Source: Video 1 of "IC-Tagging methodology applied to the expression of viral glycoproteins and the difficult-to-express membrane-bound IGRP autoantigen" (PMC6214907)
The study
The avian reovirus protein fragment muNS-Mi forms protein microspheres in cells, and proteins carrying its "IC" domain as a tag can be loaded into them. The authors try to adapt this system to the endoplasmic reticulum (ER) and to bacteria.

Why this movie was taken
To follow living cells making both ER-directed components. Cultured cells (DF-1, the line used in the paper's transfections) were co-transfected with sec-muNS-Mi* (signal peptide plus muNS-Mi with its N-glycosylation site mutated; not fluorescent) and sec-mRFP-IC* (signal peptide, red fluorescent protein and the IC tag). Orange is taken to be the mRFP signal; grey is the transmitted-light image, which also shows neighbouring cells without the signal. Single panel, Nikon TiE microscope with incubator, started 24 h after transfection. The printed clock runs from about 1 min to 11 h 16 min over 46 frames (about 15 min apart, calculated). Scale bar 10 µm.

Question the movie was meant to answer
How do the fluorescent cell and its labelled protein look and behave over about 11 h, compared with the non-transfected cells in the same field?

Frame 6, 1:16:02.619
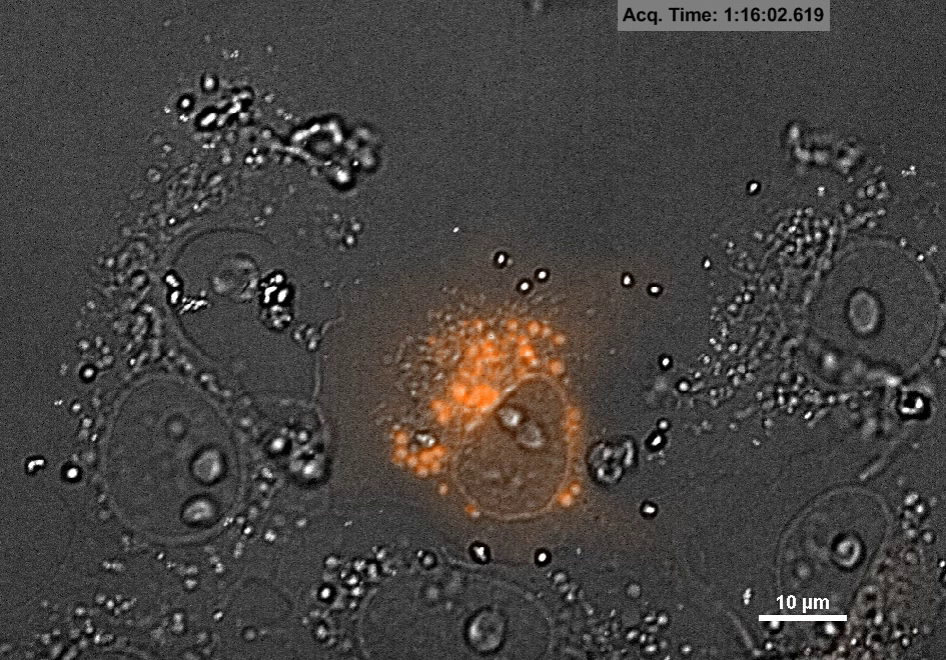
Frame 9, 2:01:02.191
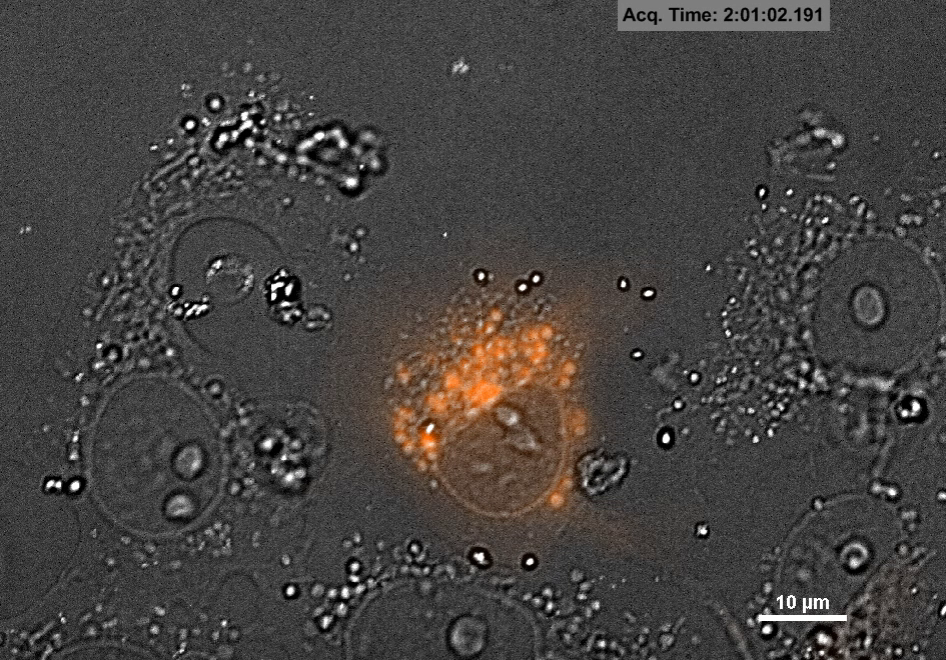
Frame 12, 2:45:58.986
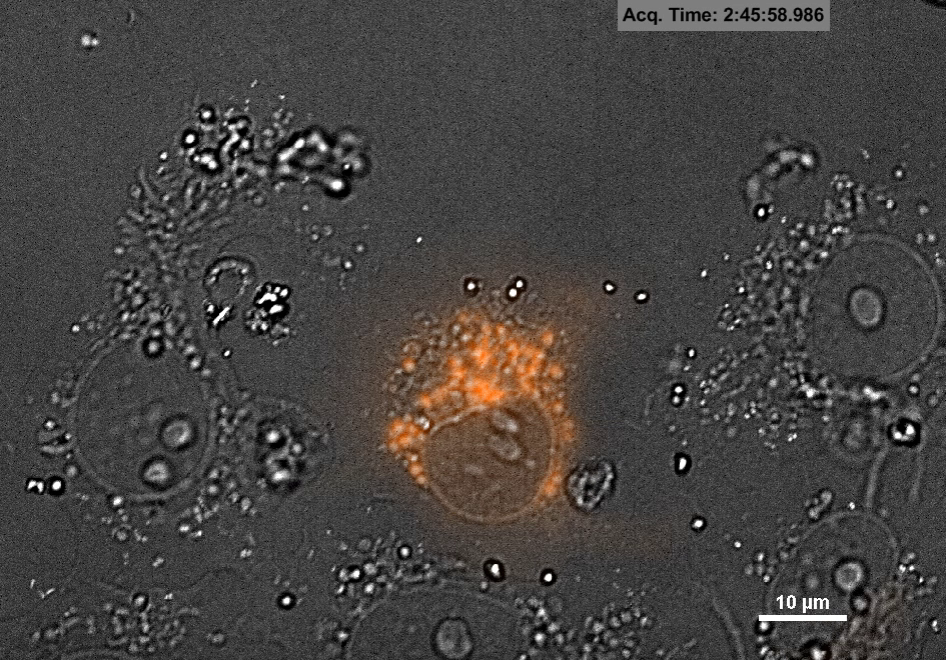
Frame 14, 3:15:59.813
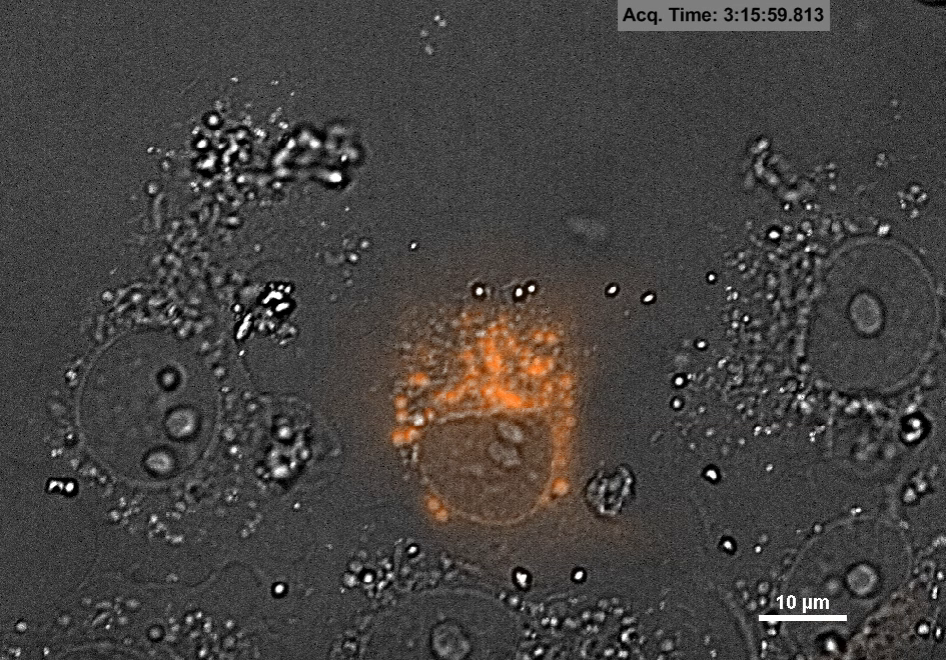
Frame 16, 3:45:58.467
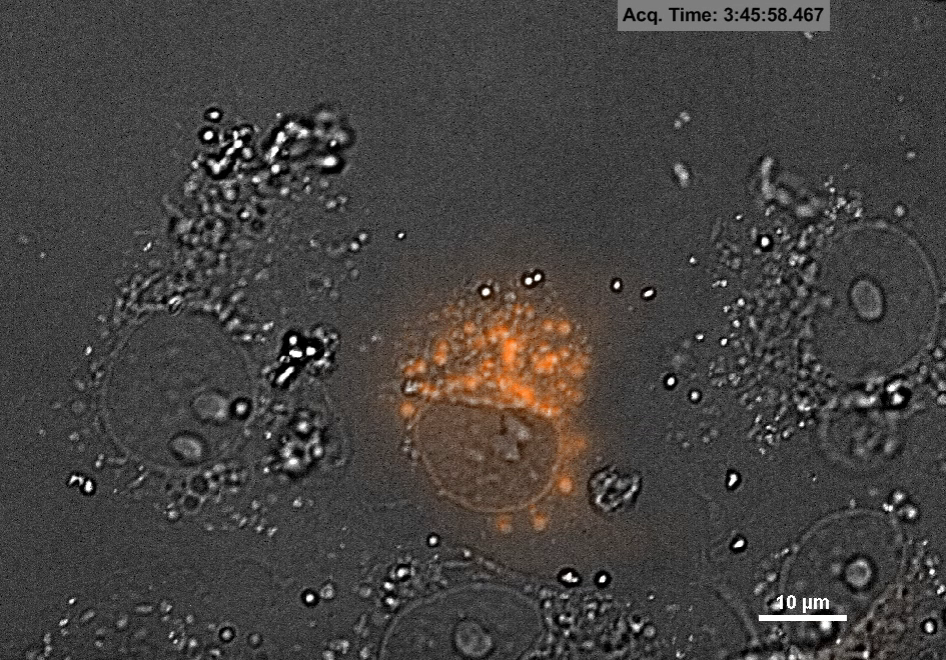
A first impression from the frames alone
MRFP bodies repeatedly pack and separate at local sites without lasting coalescence. Seen: a raft of about ten bodies forms by 0:46-1:16, loosens by 2:01, regroups at 2:46 and separates again at 3:16, with later cycles at both nuclear edges. Bodies in contact remain resolvable. Inference: the bodies behave as solid particles or membrane-bounded carriers with reversible tethers, not as freely merging droplets. Repetition at the same places suggests a local transport trap. This bears directly on whether IC-loaded material is a microsphere or a vesicle.

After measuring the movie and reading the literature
Protein-filled bodies crowd together; repeated cycles not shown
In one living cell, one raft of about a dozen glowing bodies is already packed at the start, shifts round the turning nucleus and thins out after about three hours; repeated packing and separating at fixed places, and bodies never merging, could not be demonstrated.

Everything here rests on one raft in one cell, with one plane every 15 minutes. Single bodies cannot be followed between frames, so contact, release and tethering are untested.

The cell carries many small red bodies, and about a dozen crowd at the lower-left edge of its nucleus for three hours. They are about 0.8 um wide and 1.2 um apart, and a synthetic test shows such bodies can be told apart down to about 0.8 um. That part of the first reader's observation holds, except that part of the raft blurs into a bright patch in frames 8-9.

The reported cycle does not hold as told. The raft is packed in the first frame, so it does not form at 0:46. Spacing is the same in frames called packed and loose, and frame 9, called loose, is among the tightest. The last step does agree: bodies fall from 12 to 7, and the raft thins, between frames 12 and 14. The opposite edge holds too few bodies to judge.

The negative result has limits. Given the same window as the data, my control showed that raft radius is insensitive; spacing does respond. Real spacing swings by about as much as a 20 percent spread, beyond placement error, so modest breathing of the raft is not excluded. Swings of 40 percent or more are.

The site is not fixed. The raft moves 81-90 degrees clockwise round the nucleus, and the nucleus turns the same way by 48-66 degrees in five estimates. A poorly tracked neighbour nucleus ended near zero but wandered by 30 degrees, which is the likely error. That the turning nucleus and nearby cytoplasm carry the raft is inference, and the raft turns further than the nucleus.

Lasting separateness cannot be claimed. Later the signal fades by about 44 percent, sharpness falls, detected bodies drop from 67 to 23, and unresolved patches persist. An assumed layer of 2-4 um would make 22-56 percent of apparent contacts mere overlaps.

The passages I read use this movie only to show cell health. Fixed cells show crowded separate bodies with muNS, and in one cell larger masses as well. The nearest paper opened, on rotavirus inclusions, met the same limit: light microscopy could not tell packing from fusion (PMC3479128). What remains new is one raft staying mostly resolvable for three hours while it moves. Low interest.

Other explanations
A) Solid or membrane-bounded bodies with reversible tethers. For: separate bodies at about 1.2 um for 3 h; NN swings of about 20% and the frame-14 thinning. Against: reported timing does not match NN; contacts unresolvable in time. Bodies mostly not merging in frames 1-14: 0.55; reversible tethers: 0.15.
B) Local transport trap at fixed sites. Against: raft angle changes 81-90 deg. A trap moving with the nucleus is not excluded. 0.1.
C) Depth overlap and detection changes. Simulation at the observed density: 22% (2 um layer) to 56% (4 um) of apparent contacts are not contacts; thickness assumed. Contributes, 0.7.
D) Merging hidden by blur. For: counts fall 67 to 23, lasting patches late. Against: brightness and sharpness fall together. 0.3, cannot tell.
E) Lysosomes or endosomes holding mRFP: mRFP persists in lysosomes (PMC3931630). Against: Pearson >0.9 with muNS in fixed cells, which does not exclude microspheres in lysosomes. 0.2.
These are not mutually exclusive.

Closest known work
Nearest: PMC3479128 (passages opened). Live rotavirus viroplasms crowd near the nucleus and fuse, needing microtubules; at microscope resolution dense packing and fusion could not be told apart. Same: crowded viral-protein inclusions and the same optical limit. Differs: infected cells, cytosolic, fusion seen by EM. Left as new here: only that 1 raft of ER-directed muNS-Mi bodies stays mostly resolvable for about 3 h while moving round the nucleus.
PMC13713037 (passages opened): avian reovirus factories liquid by FRAP, about 80% recovery of sigmaNS; infection, cytosol.
PMC6611407 (passages opened): ER-derived protein bodies cluster in plant cells; fixed.
PMC2980485 (passages opened): IC-tag and muNS inclusions; no live dynamics in the passages returned.
PMC6083906 (passages opened): mammalian reovirus muNS remodels ER; different virus.
PMC3931630 (passages opened): red proteins persist in lysosomes.
Nuclear rotation in cultured cells: established knowledge; no paper opened (one search, a check, gave none).

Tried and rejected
Fixed-corner peak count: raft leaves the corner. Unwindowed expansion control: replaced by the same-window control, which showed Rg is insensitive. Windows of 30, 38 and 48 px with bleach-scaled threshold: Rg level follows window size, no reproducible cycle, NN partly window-dependent. Right-edge series: too few bodies. Late patch segmentation as merging evidence: depends on threshold and blur. Neighbour nucleus: lost by the first tracker, wandering in the second, so only a rough error estimate. Orange layer is half-resolution in colour; this does not explain spacings of about 10 px. No spliced or repeated frames suggested by frame differences.

